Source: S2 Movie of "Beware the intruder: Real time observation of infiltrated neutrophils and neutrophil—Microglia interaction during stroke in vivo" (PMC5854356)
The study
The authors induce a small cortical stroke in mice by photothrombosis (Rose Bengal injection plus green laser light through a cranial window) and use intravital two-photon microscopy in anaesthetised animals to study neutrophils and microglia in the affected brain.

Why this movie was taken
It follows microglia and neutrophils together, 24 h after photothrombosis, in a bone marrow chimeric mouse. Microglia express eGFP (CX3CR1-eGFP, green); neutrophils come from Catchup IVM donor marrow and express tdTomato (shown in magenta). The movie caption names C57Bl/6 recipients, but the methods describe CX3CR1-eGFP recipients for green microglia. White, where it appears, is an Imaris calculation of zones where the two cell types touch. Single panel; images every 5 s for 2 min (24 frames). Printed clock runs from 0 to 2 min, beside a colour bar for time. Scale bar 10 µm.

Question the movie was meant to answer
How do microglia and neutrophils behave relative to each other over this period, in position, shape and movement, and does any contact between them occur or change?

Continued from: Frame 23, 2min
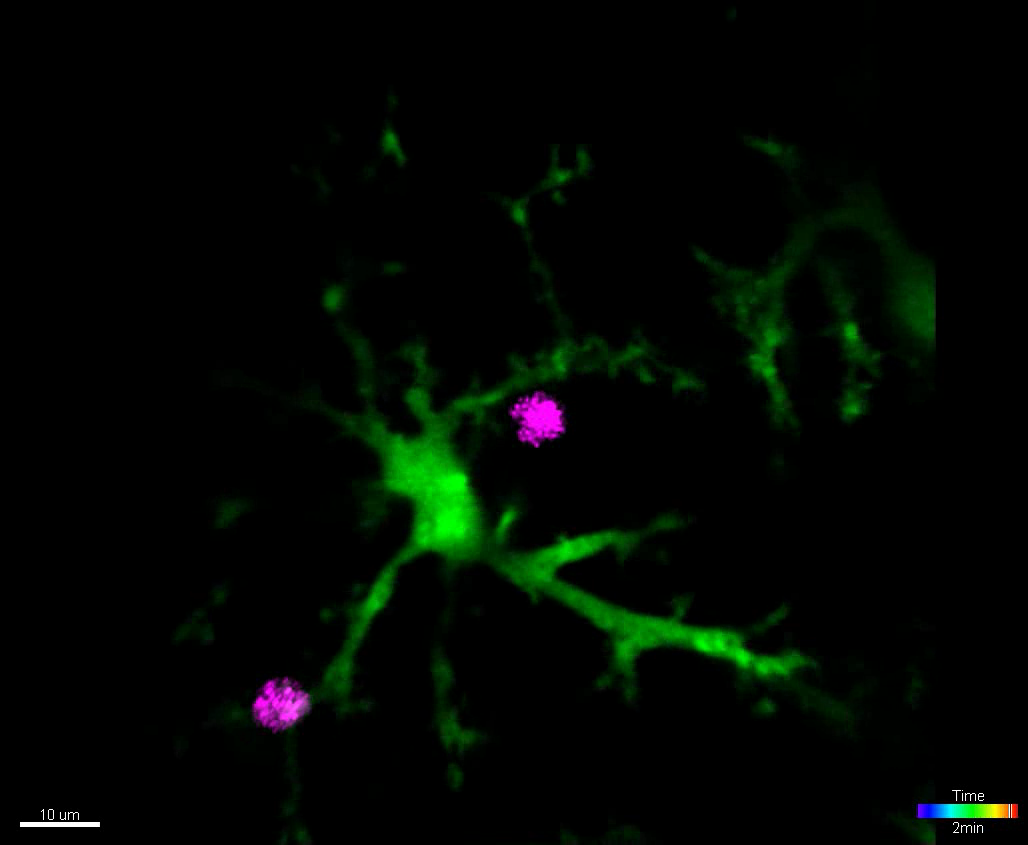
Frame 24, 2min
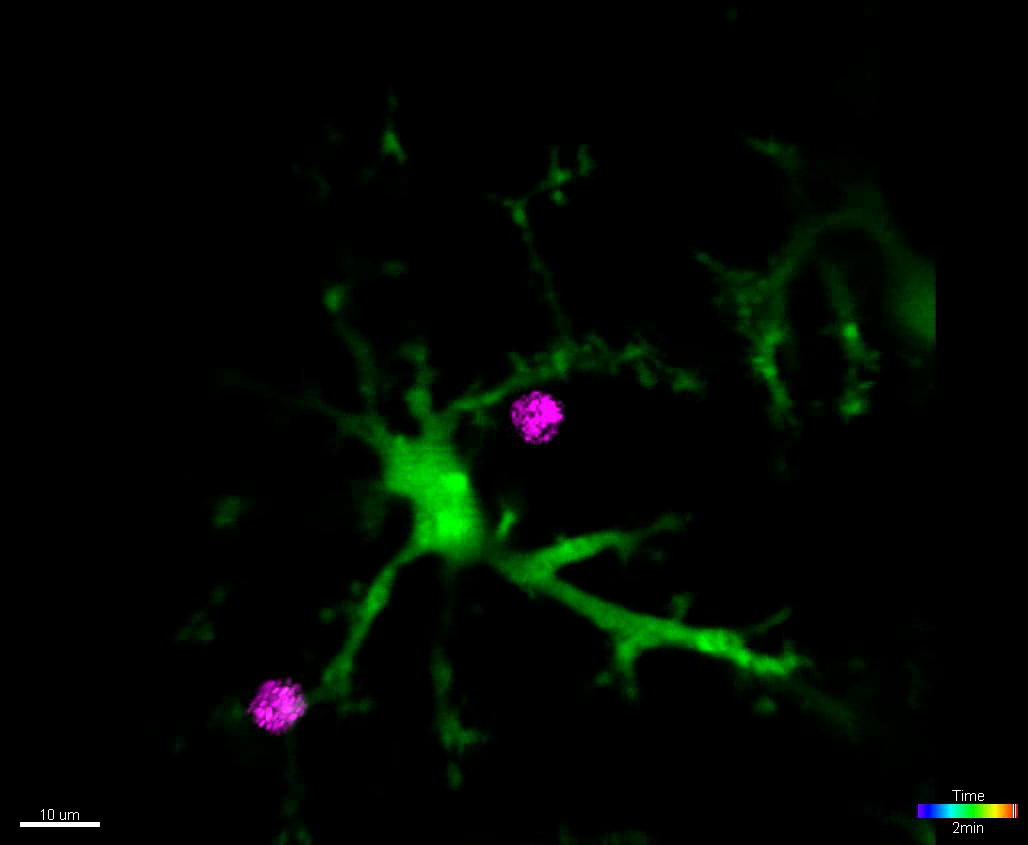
Neither encounter changes in this last step of about 5 s: the neutrophil near the soma stays free, and the lower one stays in contact. The freed neutrophil shows no calculated contact and shifts by about half a micrometre, slightly back toward the primary process, so its earlier drift is not sustained crawling. It looks smaller and rounder again, but its tdTomato is also fainter than before, so neither this nor the roughening before it is good evidence of membrane ruffling or contraction.

The lower neutrophil moves about a third of a micrometre away from its process tip, but faint contact persists on the facing side. The thin microglial stalk still reaches it and could be holding it loosely, though touching does not prove adhesion. The microglial soma and main branches stay still, and no cup forms around either neutrophil. Release near the soma therefore holds to the end without pursuit, while the fate of the lower neutrophil remains open.

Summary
Twenty-four hours after the stroke, one branched microglial cell meets two rounded neutrophils within its territory. In microglia generally, the soma and main branches stay anchored while actin-driven twigs sample tissue. That pattern is seen here, without pursuit or visible engulfment. At 0 s the upper neutrophil is pear-shaped, its tip on a primary process. By about 15 s it has pulled the tip in, probably through cortical contraction, and its contact is at its broadest, about 2.6 µm across. Contact then shrinks, lapses at about 45 s and returns as a speck at 50 s. A short neutrophil tip briefly carries it around 55-60 s. The last speck goes by about 75 s, and from about 80 s a narrow gap lasts to the end at about 115 s. The lower neutrophil keeps a fluctuating contact throughout. It ends about 3 µm from the thick end of its process, with a thin eGFP stalk bridging the space. Both neutrophils end only about 1-2 µm from where they began, close to local tissue drift of about 1 µm, so neither clearly crawls. Meanwhile, the microglial cell extends and partly withdraws small spurs and twigs, including away from both neutrophils.

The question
The movie answers this partly. Contact occurs and changes: the upper neutrophil touches the process at 0 s, contracts against it by about 15 s, is nearly detached at 40-50 s, reconnects at 55-60 s, and stays apart from about 80 s. The lower neutrophil stays in contact, although its calculated contact varies with signal quality. The microglial cell keeps its position and overall shape, and only fine tips change. The upper separation follows mostly from neutrophil reshaping and small shifts. However, both reporters dim together at 20 s, and the upper neutrophil loses over half its tdTomato signal by the end, which shrinks its outline and could account for up to about half a micrometre of the gap. Drift and limited depth resolution also prevent assigning a cause firmly. Two minutes and two neutrophils cannot show how contacts began or whether uptake follows. In the paper's longer companion movie, a microglial cell fans its branches toward a passing neutrophil within about 2 min, and fixed tissue from another stroke model shows engulfment (PMC6513908), so the lack of pursuit here need not be general.

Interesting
1. Both neutrophils remain nearly round and stationary. They could be resting, held by adhesion or dying; immobility is fairly certain, its cause is not. Longer imaging with annexin V and a viability dye, plus integrin blockade, would separate these.

2. The lower neutrophil lies between the microglial process end and a thin eGFP process rising from its other side. The part of that thin process next to the neutrophil is faint at first and shows more clearly from about 35 s. Two branches, perhaps from different microglia, could be holding it. The position is moderately certain, contact with the second process is not. Finer depth stacks and sparse multicolour microglial labelling would trace ownership, and cutting one process by laser would test tethering.

3. A neighbouring eGFP cell arches around a dark space, and its two descending branches change in opposite ways. A thin twig appears on the inner one at 45-60 s, about 6 µm long, then shortens by about 2 µm by 80 s and ends in a bright bulb, while the far end of the outer one fades. This might be surveillance along a vessel or another damaged structure, but the twig appears too fast for ordinary process growth, so a change of focus is likely. A plasma dye with volumetric imaging would test it, and blocking P2Y12 would ask whether ATP/ADP guides the branches.

